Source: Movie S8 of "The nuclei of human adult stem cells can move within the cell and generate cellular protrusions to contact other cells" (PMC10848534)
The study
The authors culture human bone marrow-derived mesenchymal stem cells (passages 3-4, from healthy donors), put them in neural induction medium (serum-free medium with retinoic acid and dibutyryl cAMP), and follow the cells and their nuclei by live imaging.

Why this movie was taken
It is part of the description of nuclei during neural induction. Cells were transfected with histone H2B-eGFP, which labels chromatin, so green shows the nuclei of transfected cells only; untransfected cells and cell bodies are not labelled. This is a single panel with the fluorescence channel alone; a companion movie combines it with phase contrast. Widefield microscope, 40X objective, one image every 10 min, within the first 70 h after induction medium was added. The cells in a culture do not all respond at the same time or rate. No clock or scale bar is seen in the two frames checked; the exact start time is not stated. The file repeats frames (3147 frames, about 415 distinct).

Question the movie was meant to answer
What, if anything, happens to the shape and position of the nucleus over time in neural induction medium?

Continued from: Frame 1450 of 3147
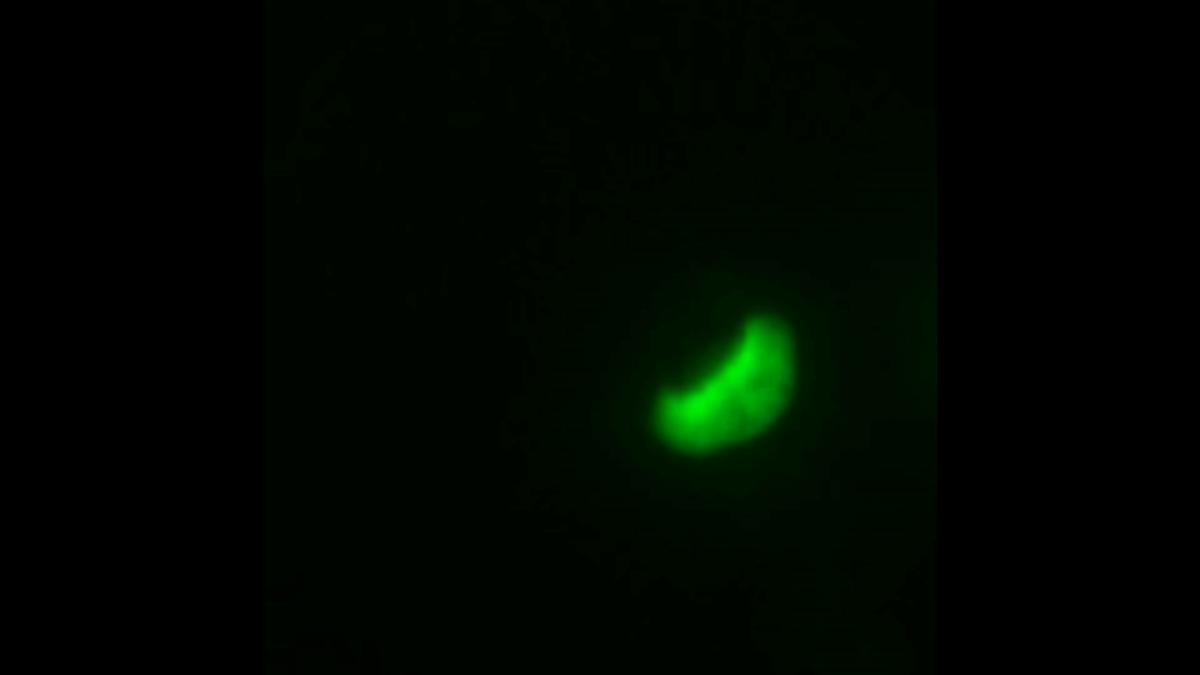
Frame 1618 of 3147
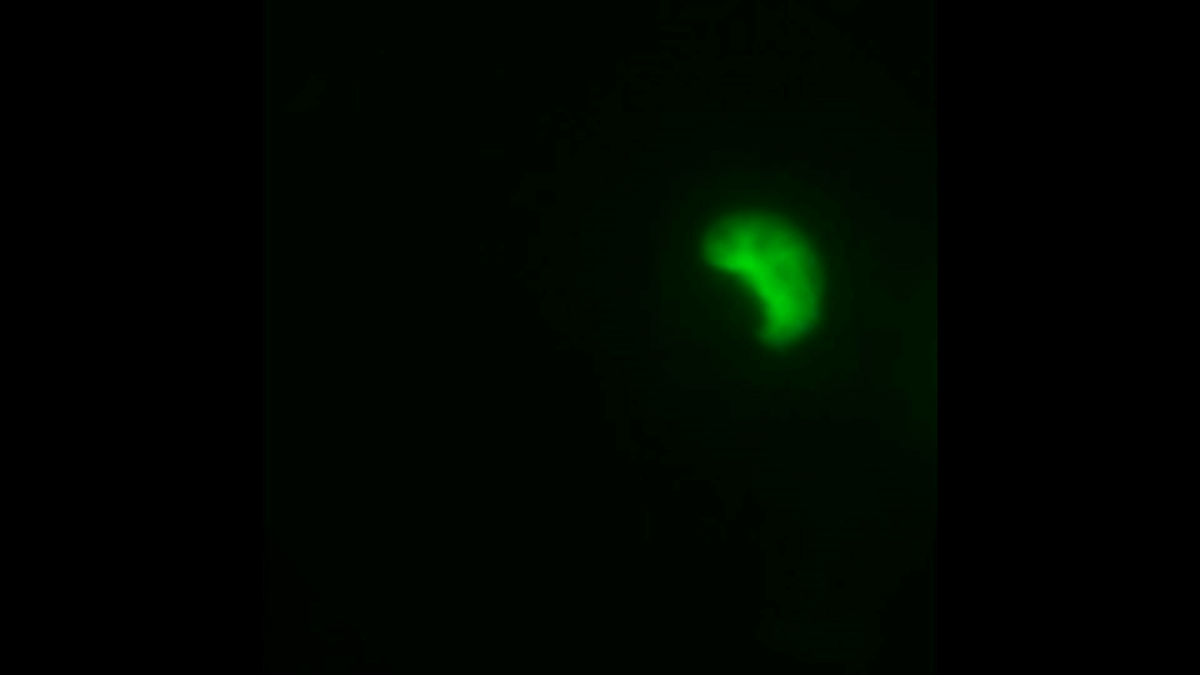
The nucleus first stalls, then makes another short dash along the cell edge, and keeps its hollow while turning. For about two and a half hours by frame count it stays a crescent, rocking one way and back while small corners come and go on its outer flank. Within roughly 35 minutes it then advances almost half its length, with a broad lobe in front, a tight waist and a blurred, dim lobe behind, before recurving into a smooth crescent as travel slows. A front-first pull, or a push from behind, against local resistance at the waist would explain this; the waist is brightest in H2B-eGFP, consistent with thicker chromatin there. The blurred lobe may have tilted out of focus.

From its position before the dash, the long axis turns some 70°, and the hollow turns with it until it faces partly backward. The companion phase-contrast recording of the same cell gives the frame of reference: the convex flank stays against the edge of the rounded cell and the hollow keeps facing the cytoplasm, so the hollow turns because the nucleus moves around the cell's periphery. Unlike the earlier crossing, the hollow never flattens and reopens elsewhere. The H2B-eGFP-bright ridge still follows the hollow. This nucleus thus moves and reshapes while remaining in interphase.

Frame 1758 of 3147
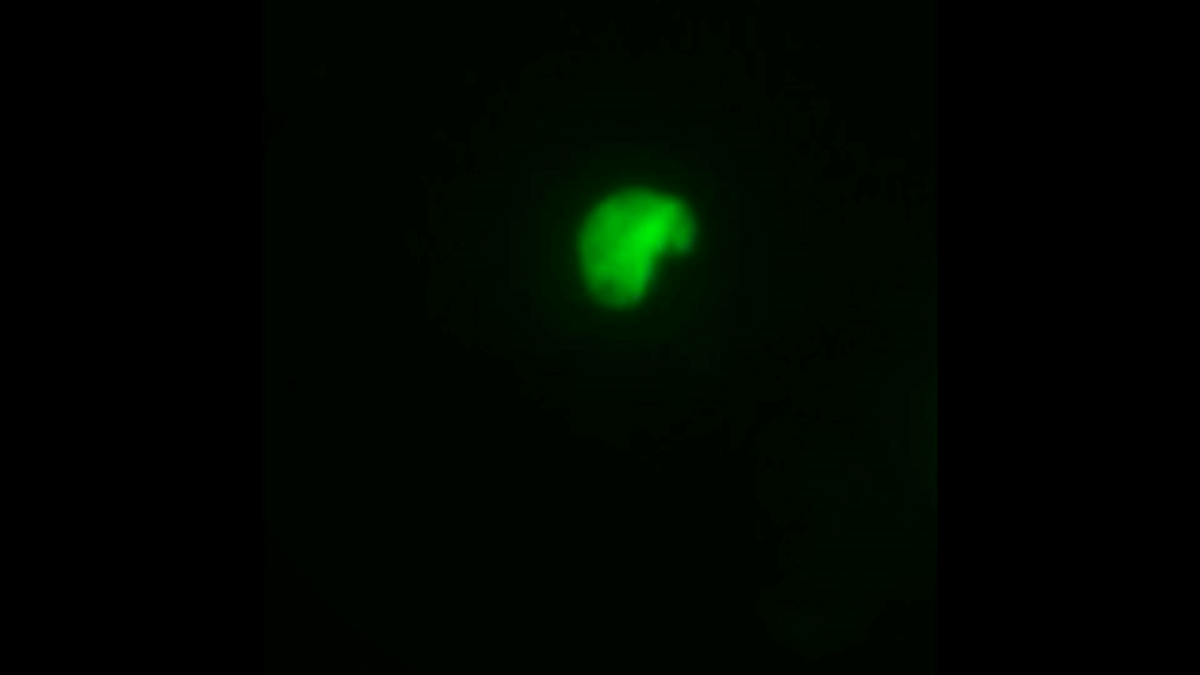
The nucleus makes another burst of travel around the cell edge and swings its hollow round to its trailing side. For roughly two hours of this three-hour interval, by frame count, it stays a crescent; one step forward is mostly undone. It then moves about 0.7 of its length in 30 minutes, led by a broad lobe, with a narrow lobe behind a waist that now pinches from both flanks. As it slows, it shortens into a compact bean, and the hollow narrows to a cleft with the small lobe hooked beside it.

This sequence fits a front advancing while the rear is held by attachments or tight surroundings, then pulled in. H2B-eGFP brightens as the nucleus shortens, suggesting deeper-stacked chromatin. The long axis and hollow turn some 100° together. In the companion phase-contrast recording of the same cell, the nucleus slides along one side of the rounded body with its hollow still towards the cytoplasm, and the body's centre shifts only about a third as far as the nucleus. Most of this burst is therefore movement within the cell. If a centrosome sits in the hollow, it now lies partly behind the moving nucleus, making a direct pull toward a leading centrosome less likely.

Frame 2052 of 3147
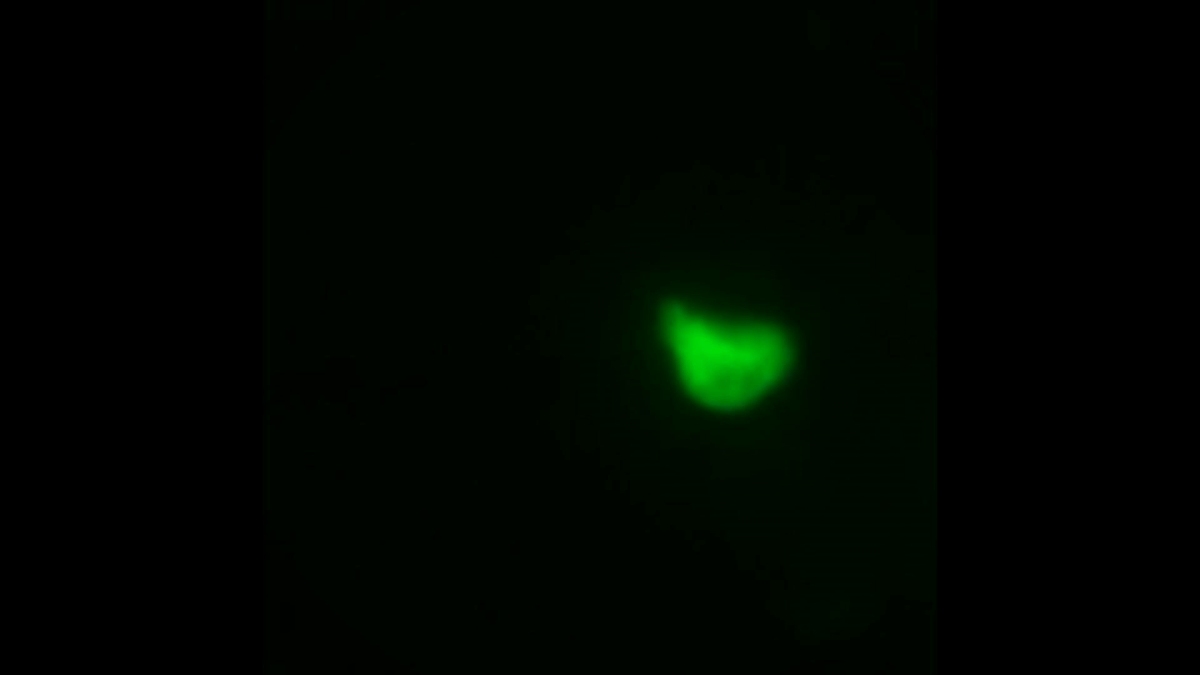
The nucleus ends a long pause with another dash, now towards the side its hollow had been facing. For about four of these six and a half hours, by frame count, it only wanders. Its hooked lobe shrinks and the cleft opens into a broad hollow. H2B-eGFP brightens while the nucleus is most compact, then dims as the crescent reopens, consistent with changing chromatin depth. In the last two hours or so it covers most of a nuclear length, drawing out a narrow tip at the rear, perhaps held by cytoskeletal attachments.

The hollow swings about 120°, beginning before the dash and continuing through it, from facing roughly along the coming path to facing sideways and slightly back, and its bright margin follows. In the companion phase-contrast recording of the same cell, the body is now clearly round and the nucleus passes from one side of it to the next along the margin, its hollow always towards the cytoplasm. The body itself shifts by nearly half a nuclear length, less than half as far as the nucleus. Motors pulling on the envelope, or a contractile cortex pushing it along the margin, could therefore move and turn the nucleus together; because the hollow leads at first and then does not, its direction alone does not reveal which way the force points.

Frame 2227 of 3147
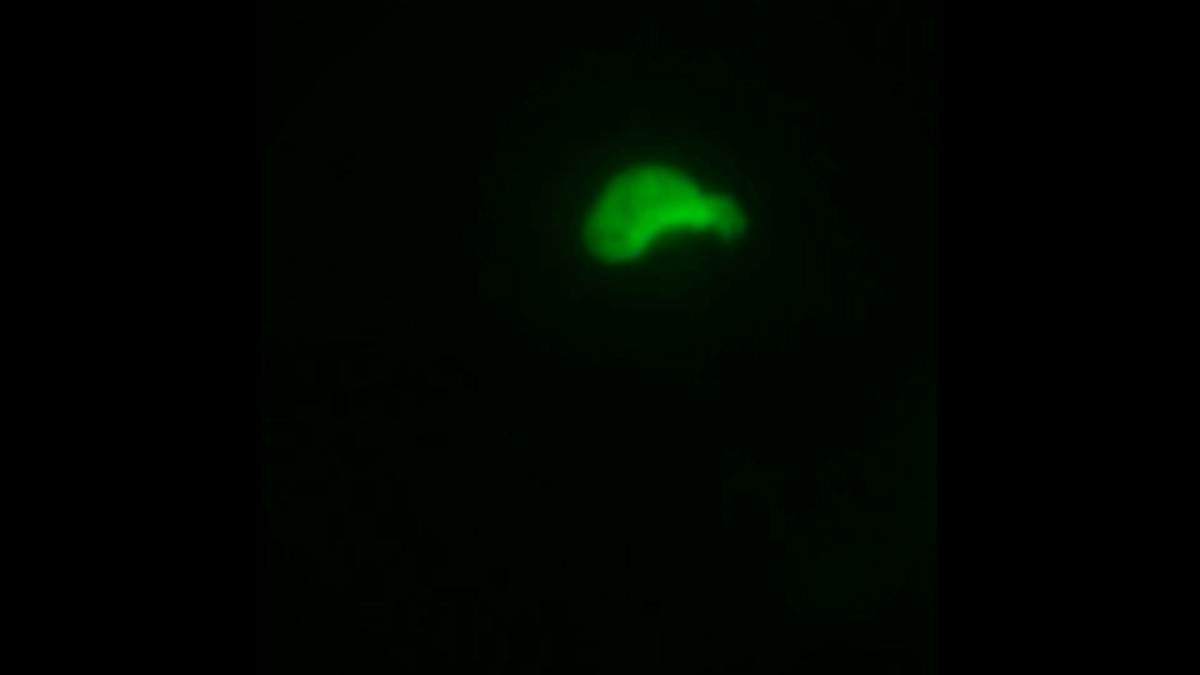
The nucleus now swings along a curved path and ends with its fastest recent dash. Over nearly four hours by frame count it covers about two and a half nuclear lengths along an arc, yet ends only a little over one length away. Its hollow turns about 200° by successive steps and mostly faces the inside of that curve. The companion phase-contrast recording of the same cell shows what lies there: the rounded cell's cytoplasm, which the nucleus circles close to the cell margin, passing from one pole of the body to the opposite one. The body itself wanders by less than half a nuclear length, so most of the arc is travel within the cell. Motors carrying the envelope along the microtubules or cortex would do this; turning of the whole cell is less likely, because in another induced cell a similar nucleus circles while the surrounding projections hold their places. With the hollow mostly to the side of travel, a simple pull toward a leading centrosome in the hollow looks unlikely.

H2B-eGFP brightens along the hollow while the nucleus is compact early on, then dims. In the last 40 minutes or so the nucleus advances about 0.8 of its length and stretches, a broad lobe leading and a narrow, waisted lobe trailing. The same end narrowed in the previous dash, suggesting a persistent rear tether or a softer region.

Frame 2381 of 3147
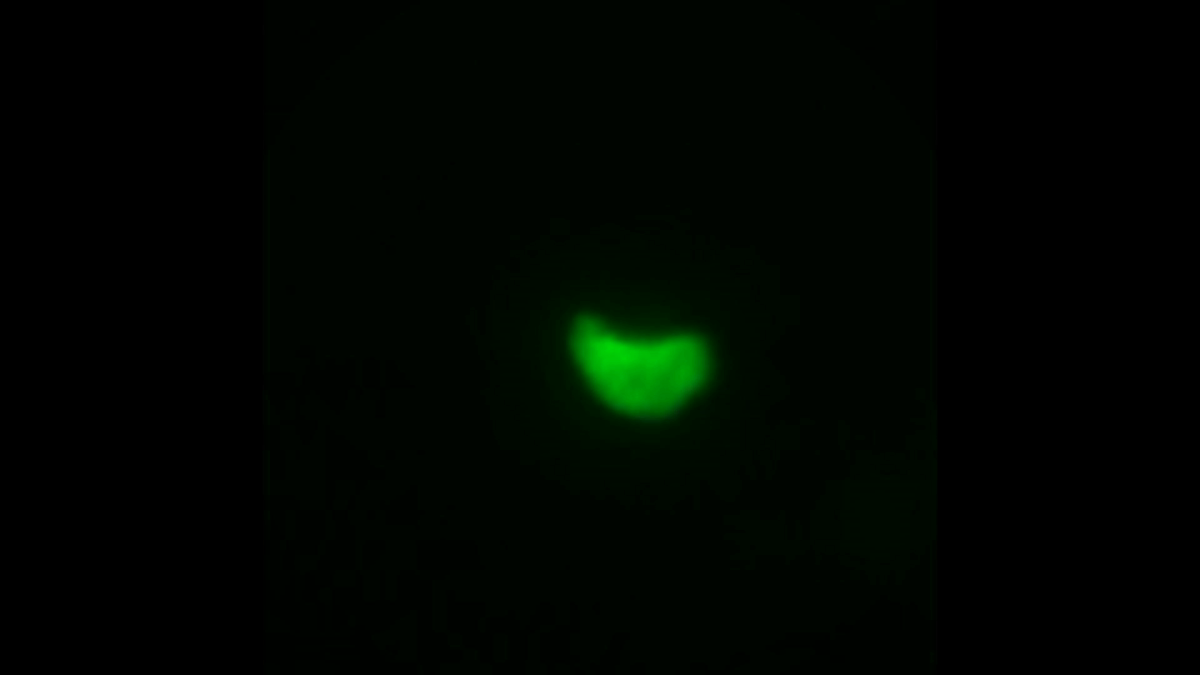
The nucleus continues the curved travel of the last interval, carrying on around the cytoplasm that its hollow faces. It first draws in its narrow trailing lobe with little net displacement, consistent with a rear restraint yielding. Over the next half hour or so it dashes about 0.8 of its length, pauses for just over an hour, then advances another half length and slows. Through this interval of nearly three and a half hours by frame count, the hollow turns about 150° and keeps facing the inside of the curve. In the companion phase-contrast recording of the same cell, the nucleus stays at the margin of the rounded body and moves from one pole to the opposite one. The body also shifts, by a little over half a nuclear length, so its centre is not a fixed pivot: motor-driven travel around the cell interior and some movement of the whole cell add together.

During the pause the hollow nearly fills, leaving a small cleft, then reopens on the same flank. Elastic recoil under a briefly weaker load could do this, as could tilt. The same end stays narrow and trailing, again suggesting a persistent tether or softer region.

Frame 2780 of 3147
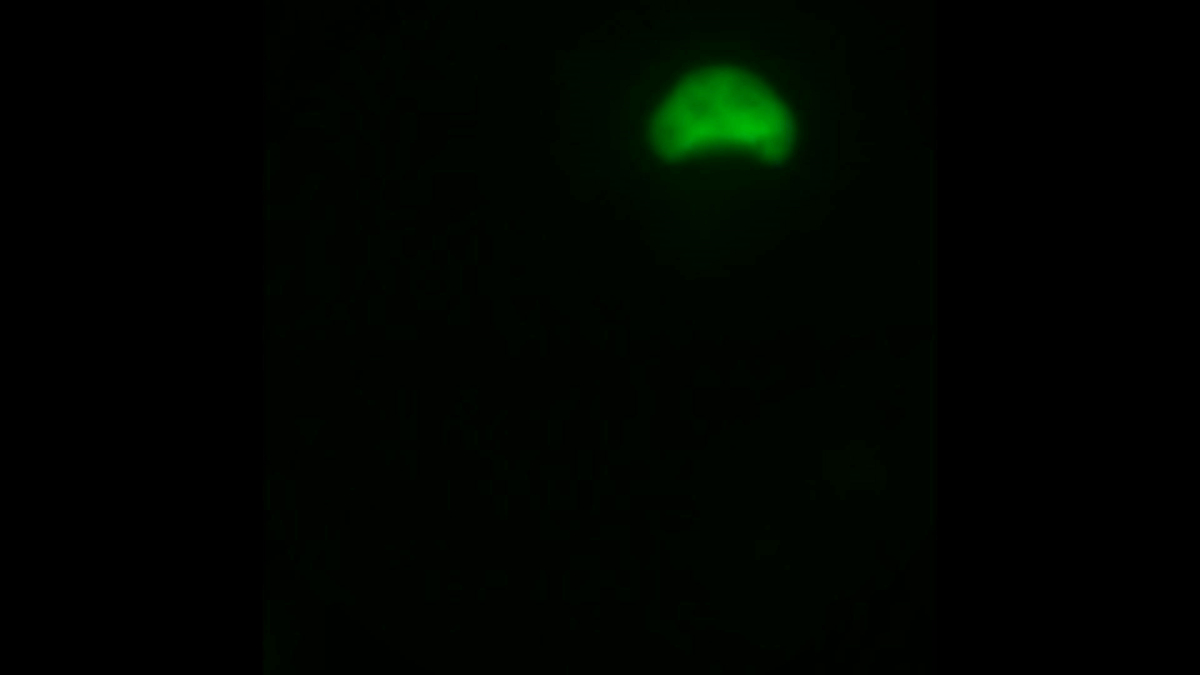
The nucleus makes another half-turn around the cytoplasm in its hollow, but this time the whole cell travels too. For about 90 minutes of this nearly nine-hour interval, by frame count, the nucleus barely moves. It covers about one nuclear length over the next 90, then continues in smaller advances along the curve before slowing, ending almost two lengths away. The hollow turns about 180°, first facing the inside of the arc and finally facing back. The companion phase-contrast recording of the same cell separates the two motions: the rounded body migrates by about one nuclear length until it touches a neighbouring rounded cell, while the nucleus moves from the rear of that displacement to its front. In an earlier study of such induced stem cells, the nucleus likewise takes the front position during migration [PMC9712539]. The rearward hollow again weakens a simple pull toward a leading centrosome.

Midway the nucleus becomes nearly round with a small side lobe, then reopens as a crescent, so the load may relax or the nucleus tilt. The same narrow end trails until the ends become more alike as travel slows, favouring a movement-dependent restraint over a fixed soft region. H2B-eGFP still marks the hollow's margin most strongly.

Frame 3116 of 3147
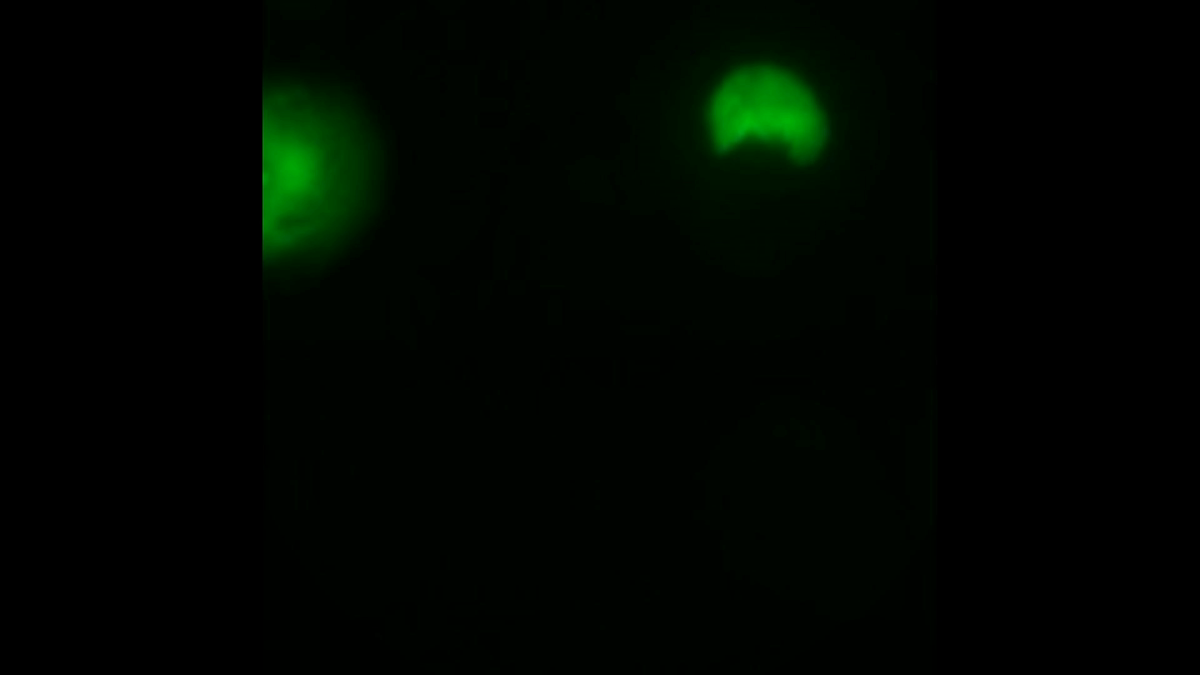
The nucleus now swings partly around the cytoplasm in its hollow and then swings back, so this motion is reversible. In the first half or so of about seven and a half hours by frame count, it moves half its length, narrows to a slim crescent and turns 65-70°. It then recovers both position and orientation within about 75 minutes. The hollow itself shifts only about a third of a nuclear length. In the companion phase-contrast recording of the same cell, the cytoplasm stays nearly in place while the nucleus swings to the side of the cell that touches a neighbour and back, bending the cell outline with it. Opposing motor pulls on the envelope could do this, as could rocking of the whole cell; contact with the neighbour may bias it, but this movie cannot show that.

In the last two hours or so, the nucleus shortens and rounds while its hollow becomes an angular cleft between small horns. H2B-eGFP brightens along that margin, consistent with folded envelope and deeper-stacked chromatin.

Out-of-focus H2B-eGFP bodies also pass briefly, early in the interval and again at its end, without settling. They are probably detached transfected cells drifting above the layer, and their state cannot be judged.

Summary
Nuclear shape reflects how far a cell is spread, the forces reaching the nucleus partly through LINC, and the resistance of lamins and chromatin. The movie follows one H2B-eGFP-labelled nucleus for about 69 h (times estimated from frame number, counted from the movie's start). It jostled and then travelled in bursts as a smooth, probably flattened oval for about 7 h. By about 9 h (frame 407) one flank had dented and projected area had fallen by nearly 40%. The dent was remodelled through grooves and points into a half-moon by 26 h. Around 29-30 h the nucleus compacted and dashed, then reopened by 32 h as a crescent hollowed toward the side it came from. Until the end it alternated pauses with dashes and swung along curved paths, the hollow turning with it. The cell body is invisible here, but the companion phase-contrast recording of the same cell shows it: the cell changes from flat to rounded, the nucleus crosses it at 29-30 h, then circles at its periphery, with the hollow facing the cytoplasm. The load that shapes the nucleus is therefore probably the crowded cell interior, rather than a small centrosomal body alone. No division or nuclear fragmentation was seen, and the chromatin looked interphase throughout.

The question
In this cell both shape and position change: the nucleus goes from a smooth oval (frames 1, 295) to a kidney shape (407), a compact egg (1352), crescents (1450, 2052) and a notched bean (3116). Change is repeated and partly reversible, but the large smooth oval does not return. The nucleus moves by several of its own lengths, in bursts; a scratch fixed in the dish shows that this is not stage drift. This movie alone cannot place the nucleus within the cell. With the companion recording, most later travel is around or across the cell, while the body itself also wanders and, between about 52 and 61 h, migrates roughly one nuclear length. An earlier study of the same cell type under neural induction also describes nuclei moving to the cell periphery, becoming kidney-shaped and then circling rapidly [PMC9712539]. In the paper's recording without induction, the one labelled nucleus followed stays an oval of steady proportions for 20 h. That supports a link with induction, but one cell each, a shorter control and an uncertain start time do not prove it.

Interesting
First, the hollow faces the cell interior and its margin is often brightest in H2B-eGFP, yet it closed and re-formed when the nucleus crossed the cell. Pressure from packed cytoplasm against a nucleus held at the cortex could explain this (moderately confident in the geometry, less in the force). Image centrosomes, microtubules, vimentin and cortical actin live, then depolymerise microtubules, inhibit myosin II or disrupt LINC.

Second, projected area falls to less than half its starting value by frame 1352 and remains small in frames 2052 and 3116; most of the loss comes around 7.5-10 h, as the dent forms, long before the dash. Losing spread should thicken the nucleus and fold its lamina, whose excess surface is smoothed only in fully spread cells [PMC10308086], but volume could also fall. Total H2B-eGFP signal drops to about 40%, perhaps through bleaching or loss, so slow dimming says little about compaction. Confocal stacks with lamin and membrane labels, plus confined spreading, would distinguish these.

Third, dashes often draw out a narrow trailing end, and curved swings can reverse. This may reflect rear tethering and opposing motors (low to moderate confidence). Faster imaging with labelled cytoskeleton and a cytoplasmic landmark would separate nuclear sliding from cell turning, and dynein or myosin II inhibition and untreated controls would test the cause.

